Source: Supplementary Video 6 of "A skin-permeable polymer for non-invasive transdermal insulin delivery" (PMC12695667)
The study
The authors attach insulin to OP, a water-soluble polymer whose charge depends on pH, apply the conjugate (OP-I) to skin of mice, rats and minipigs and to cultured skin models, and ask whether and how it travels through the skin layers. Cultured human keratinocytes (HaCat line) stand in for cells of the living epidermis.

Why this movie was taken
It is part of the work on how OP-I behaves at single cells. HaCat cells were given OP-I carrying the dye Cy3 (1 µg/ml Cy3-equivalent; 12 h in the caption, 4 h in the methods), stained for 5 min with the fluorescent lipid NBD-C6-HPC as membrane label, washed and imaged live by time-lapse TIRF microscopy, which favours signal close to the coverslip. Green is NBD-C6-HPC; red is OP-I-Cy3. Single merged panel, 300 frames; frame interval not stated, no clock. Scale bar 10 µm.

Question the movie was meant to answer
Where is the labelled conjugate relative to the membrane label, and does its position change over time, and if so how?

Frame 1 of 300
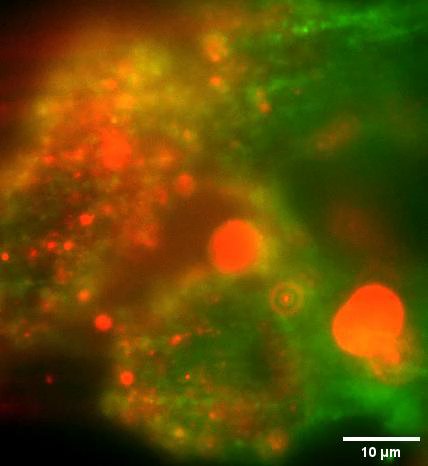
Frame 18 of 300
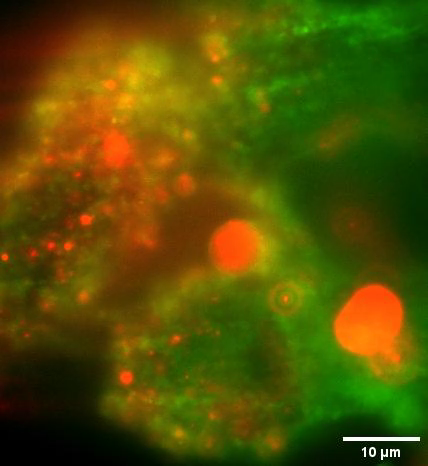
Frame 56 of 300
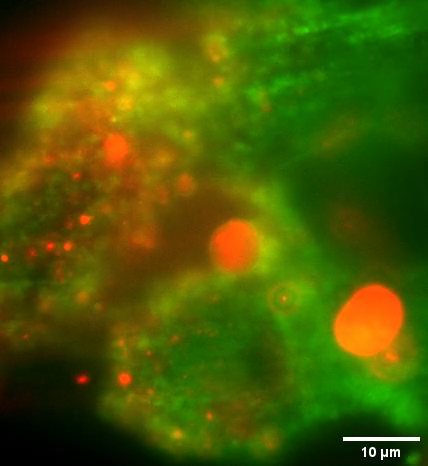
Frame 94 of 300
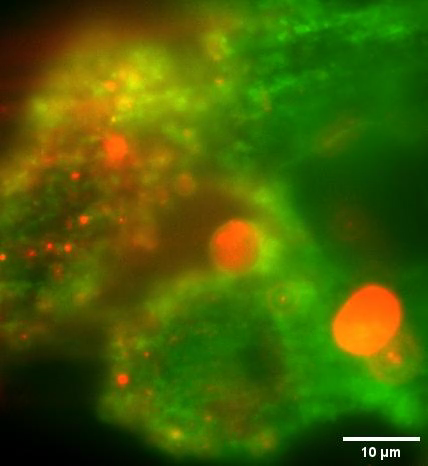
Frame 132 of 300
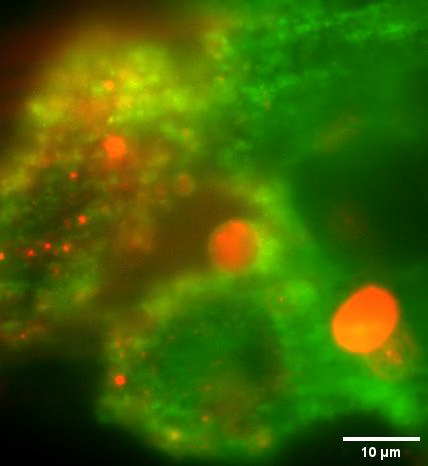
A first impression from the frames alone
A Cy3-filled vesicle empties into an NBD-rimmed ring with residual Cy3 gathered at one pole. Seen: at frame 1 this body is an almost filled Cy3 disc. By about frames 163-208 an outline carrying NBD is visible, and by frames 246-300 it is a thin ring with a dim interior and a small Cy3 remnant on one side. The notes do not describe it. Established: endolysosomes, macropinosomes and phagosomes have a limiting membrane that NBD lipid can reach, and OP changes charge with pH. Inference: it could be a membrane-bound compartment whose conjugate leaves, or collapses onto the membrane at one pole as the lumen acidifies. It would then be one of the clearest places where conjugate and membrane can be told apart. Simpler reading: lumenal Cy3 bleaches and unmasks a rim that was always there, or focus moves to the vesicle's equator.

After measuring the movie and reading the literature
Fading red dye makes vesicle look emptied
One round, dye-filled body about 2.5 micrometres wide in cultured skin cells fades about as much as its neighbours, which makes a faint rim and a bright spot that were both there from the start easier to see, although the spot does brighten for a while in the second half.

What cannot be tested comes first: there is no bleaching control, z-stack, pH reporter or organelle marker, and only one body in one movie shows the described sequence.

The first reader saw a Cy3-filled vesicle empty into an NBD-rimmed ring with residual Cy3 gathered at one pole. The look of the merged movie is right; the order of events is not.

With channels split, a round body about 2.5 um wide can be followed through the movie at nearly constant radius. Its green edge is there in the first ten frames, 6 levels above outside, and 12 at the end. The interior dip is within what colour compression can create, and a strict closed-rim test did not single the body out, though that test missed a visible case too. "A disc with an edge" is the safe description. The bright Cy3 spot at the upper edge also exists in frame 1, at the same angle.

What falls is Cy3. The body keeps about 35%; 22 of 38 other bodies keep less, as do 9 of 23 in its own cell. It does lose more than the haze (x0.29 against x0.45) and is a little fast in the first half, but haze includes out-of-focus light. Loss of this size is ordinary here. Bleaching that uncovers existing structure is the simplest main cause, inferred rather than tested.

One part resists. Polar asymmetry first weakens (2.9 to 1.65) and then grows to 4.8. Between about frames 150 and 245 the pole rises from 49 to 62 while the opposite side falls from 30 to 16. Bleaching cannot brighten a spot. But the body starts to travel about 1.5 um at that time, and 6 of 38 other bodies also brighten by more than 10% at their peak, though none as much. Whether the total is conserved depends on how it is centred (x0.83 or x1.17), so redistribution is not shown. A local change in height, rotation or a docked particle fits at least as well.

The paper cites this movie only for dots moving on membranes and says the conjugate does not enter cells. The figures and supplements opened do not show this body, nor does the confocal movie. Related N-oxide polymers are reported to enter cells by transcytosis, with macropinocytosis named, so a filled compartment would not be surprising. Here it could equally be an infolding or a bleb. A z-stack would settle that; the emptying itself is mostly appearance.

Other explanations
1. Local refocus, rotation or a docked Cy3 particle behind the late pole rise (about 65% for that phase). For: rise coincides with about 1.5 um of travel; fitted spot is narrower late, about 3 px (earlier fits hit bounds, so weak); 6 of 38 other bodies also brighten >10% at their peak in that interval. Against: no matching turn in field-wide sharpness, so it must be local. Needs a z-stack.
2. Conjugate redistributing within the body to one pole, f150-245 (about 15%). For: pole up while antipole halves; ring-centred total falls only like haze (x0.83 and x0.81). Against: the spot predates it; the spot-centred total instead rises x1.17, so conservation depends on the measure; only 1 of 39 bodies (not this one) showed peak up with total down on that measure.
3. Efflux/emptying (about 10%). For: faster loss than haze, notably after frame 245 (32.6 -> 18.5, x0.57, haze about x0.85). Against: typical of other bodies; pole and antipole fall together then.
4. pH-driven collapse onto membrane (under 5%): no pH reporter.
5. Green rim from video compression (about 15%, likely contributes early): false bumps 1-4 levels; late edge of 12 exceeds them, but the strict rim test failed.

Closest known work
PMC12695667 (source, opened): same conjugate, cells and movie; reports moving membrane dots, not this body. PMC12301002 (opened, review): the related N-oxide polymer OPDEA binds phospholipids and is taken up by adsorption-mediated transcytosis, with macropinocytosis named for small micelles; so polymer-filled compartments are expected for the family; differs in polymer and has no vesicle time course in the passages read. PMC12677692 (opened): Cy5-labelled OPDEA-PCL micelles are quickly endocytosed by hepatocytes; different polymer, cargo and cell. PMC8948665 (opened, review): photobleaching as permanent loss of fluorescence on exposure; same general cause as favoured here, no such vesicle. Left as new: at most one unexplained late brightening of one spot on one body, not a biological finding.

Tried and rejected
Backward ring fit lost the ring after frame 260; replaced by forward tracking. First blob cohort had merged, jumping tracks; replaced by stricter unique tracks, some still noisy and some gaining signal. Disc-plus-spot fit hit bounds around frames 63-160. Colour compression simulated. Local drift too small for the shift. No field-wide refocus at frame 150, though these measures also change with bleaching. Closed-rim test over 39 bodies gave no separation and failed its own positive case. Spot-centred total rose x1.17 where ring-centred total fell x0.83, so I no longer lean on conservation.

